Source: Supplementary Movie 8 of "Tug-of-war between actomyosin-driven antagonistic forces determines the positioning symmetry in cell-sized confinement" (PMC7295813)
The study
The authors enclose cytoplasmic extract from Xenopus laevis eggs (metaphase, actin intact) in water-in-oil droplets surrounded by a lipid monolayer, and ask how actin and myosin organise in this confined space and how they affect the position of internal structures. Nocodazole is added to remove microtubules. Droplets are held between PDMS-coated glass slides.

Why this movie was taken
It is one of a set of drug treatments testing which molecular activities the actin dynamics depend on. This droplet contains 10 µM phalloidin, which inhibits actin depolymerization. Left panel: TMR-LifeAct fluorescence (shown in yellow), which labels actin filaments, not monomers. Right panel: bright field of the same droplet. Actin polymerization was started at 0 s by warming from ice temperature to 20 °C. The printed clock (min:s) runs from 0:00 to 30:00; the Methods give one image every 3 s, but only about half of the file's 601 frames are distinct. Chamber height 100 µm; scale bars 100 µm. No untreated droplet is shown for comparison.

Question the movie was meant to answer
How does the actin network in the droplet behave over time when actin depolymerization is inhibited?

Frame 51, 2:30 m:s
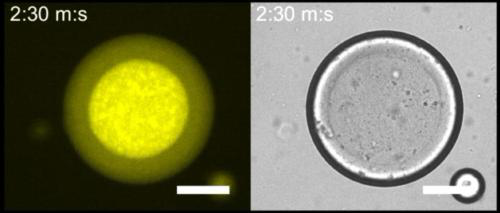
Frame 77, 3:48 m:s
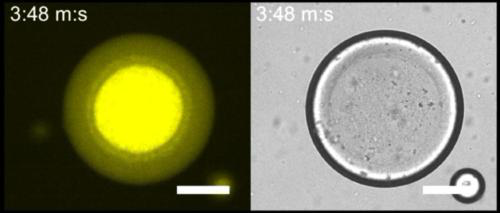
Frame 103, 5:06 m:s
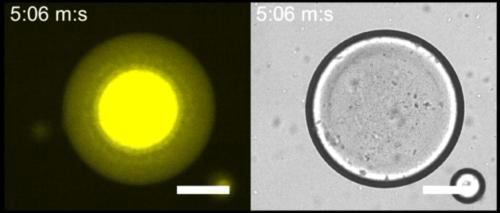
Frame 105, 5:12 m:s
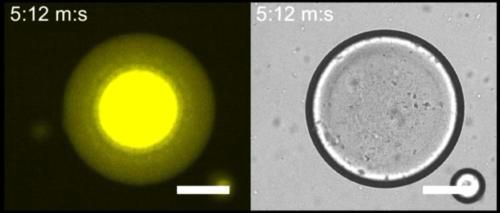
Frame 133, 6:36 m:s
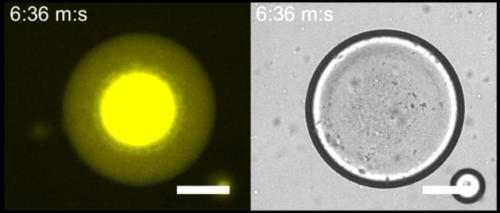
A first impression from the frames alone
Two further droplet-wide actin rings form and close in although phalloidin should block filament disassembly. If contraction simply locked all actin into one stabilised gel, the rim should stay empty. Instead a LifeAct ring appears near the boundary at about 2:00 and becomes a collar by 3:48. A second ring with less than half the added signal follows about 100 s later, and no comparable third ring follows. The stepwise loss suggests a finite reserve that is spent rather than recycled. That reserve could be monomer left unpolymerised by the first round, a phalloidin dose too low to cover all the actin, or filaments that the first gel left behind. The ratio of successive ring signals could in principle measure the recycled fraction.

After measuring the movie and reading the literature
Two fading actin rings, then faint arcs
In one droplet of frog-egg extract given an actin-stabilising drug, two weakening actin rings close in on the first gel, as the authors report, and the rim then keeps sending in faint partial arcs until about 23 minutes rather than falling fully silent.

Warmed frog-egg extract makes an actin gel that contracts; in untreated droplets the emptied rim then refills and sends in a new ring about every 45 s. The question was why a droplet whose filaments are stabilised by phalloidin makes any further rings.

The cause cannot be tested here: there is one phalloidin droplet, with no dose series, assembly block or same-batch control.

The observation holds. Two crests leave the rim after the first gel, reaching 55 px from the centre at 3.2 and 4.8 min, in 8 of 8 octants, and not through drift, bleaching or saturation. By prominence the second is 0.28-0.55 of the first between 60 and 50 px, and about 0.7 by another method at 48 px, so the ratio is not a recycled fraction. In 2 of 2 untreated droplets successive waves come every 42-48 s and do not fade like this over three minutes; in cytochalasin D there are none.

The authors already report this. Their figure marks the waves, writes 'No wave' at 7:30, and says waves were eliminated after two propagations; the text concludes that filament turnover is needed. The reserve idea is a gloss on that result.

The pixels add one qualification. Between 8 and 23 min there are 18 faint arc events, 16-62 degrees wide and 2-5 grey levels high; 18 of 18 move inward, against 0 of 2 in cytochalasin D at the same threshold. Their speed matches the earlier rings. The published kymograph, enlarged, may show traces of them without comment.

One test went against a stronger claim. I had read the arcs as phalloidin breaking rings apart, but in the long untreated movie the signal also loses coherence around the droplet after 5 min, and partial waves are described in small droplets by a later review. Fragmentation is therefore not shown to be a drug effect. A bright-field check for carried granules was uninformative.

The arcs weaken a reserve spent in exactly two rounds. Incomplete inhibition is simpler: the paper cites about 20 uM actin against 10 uM phalloidin, so up to half the subunits may be uncovered (inference). I put this at 60%, a slowly draining reserve at 25%, leftover filaments at 10%.

What would decide: unsaturated imaging with a phalloidin series through 1:1 with actin. Incomplete inhibition predicts that rings and arcs both vanish above 1:1; latrunculin after gel detachment should spare arcs only if they are leftovers.

Overall: real, already published, with a small unreplicated addition.

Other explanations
(1) Finite, unrecycled reserve, the first reader's idea (25%): fits the fall from ring 2 to ring 3. A reserve spent in two rounds does not predict inward arcs until 23 min or a rim signal that rises slightly from 10 to 30 min, but a slowly draining reserve is not excluded. (2) Leftover filaments swept in without new assembly (10%): rings start near the boundary and repeat; CK666 lengthens the period in untreated extract (paper), but no block was applied here. Not excluded, especially for the late arcs. (3) Loss of ATP or myosin drive, extract ageing (under 5%): untreated waves are reported for over 90 min, but a same-batch control is missing. (4) Drift, bleaching, focus or display artefact (under 2% for the rings). Late arcs as LifeAct-carrying granules: not settled. Bright-field texture showed no matching inward motion (r 0.03), but the bright-field signal did not show the early rings either (lag 0 both times), so that test is uninformative.

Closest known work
Nearest: PMC7295813 (opened; source paper): same droplet, same two waves, same turnover conclusion. Left as new: only the ring ratio and the weak inward arcs after 'No wave'. PMC13639344 (opened, passages; review of the same system): waves need edge polymerisation and interior depolymerisation, and become asymmetric in small droplets, so partial waves themselves are known. PMC7173961 (opened, passages): steady contraction in extract droplets; fast disassembly permits a steady state. PMC8465277 (opened, passages; review): gelation-contraction waves in extract; changing the turnover-to-contraction ratio changes network organisation. PMC3281045 (abstract opening only): jasplakinolide reduces the monomer gradient in growth cones.

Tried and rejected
Ring ratio as recycled fraction: rejected, 0.28 to 0.70 by radius and method. Core-plus-ring mass balance: rejected, core at 255. Complete third ring: weak all-angle crests near 13-14 min resolve into arcs at different angles. Phalloidin-specific break-up of rings: came out against, since the untreated Movie 2 also loses coherence (caveats: off-centre cluster, confocal noise, 12 s sampling, fixed centre). Bright-field test: first run used a wrong centre (discarded); rerun correlation 0.054 against a null sd of 0.014, equally high at neighbouring angles, with zero lag, so dominated by shared brightness change and uninformative. Odd/even frame correlation: 0.87 here but 0.58 in cytochalasin D, so not decisive. The 18 events overlap in time and threshold choice matters (32 events at 1.0 grey), so 18 is not a number of independent waves.

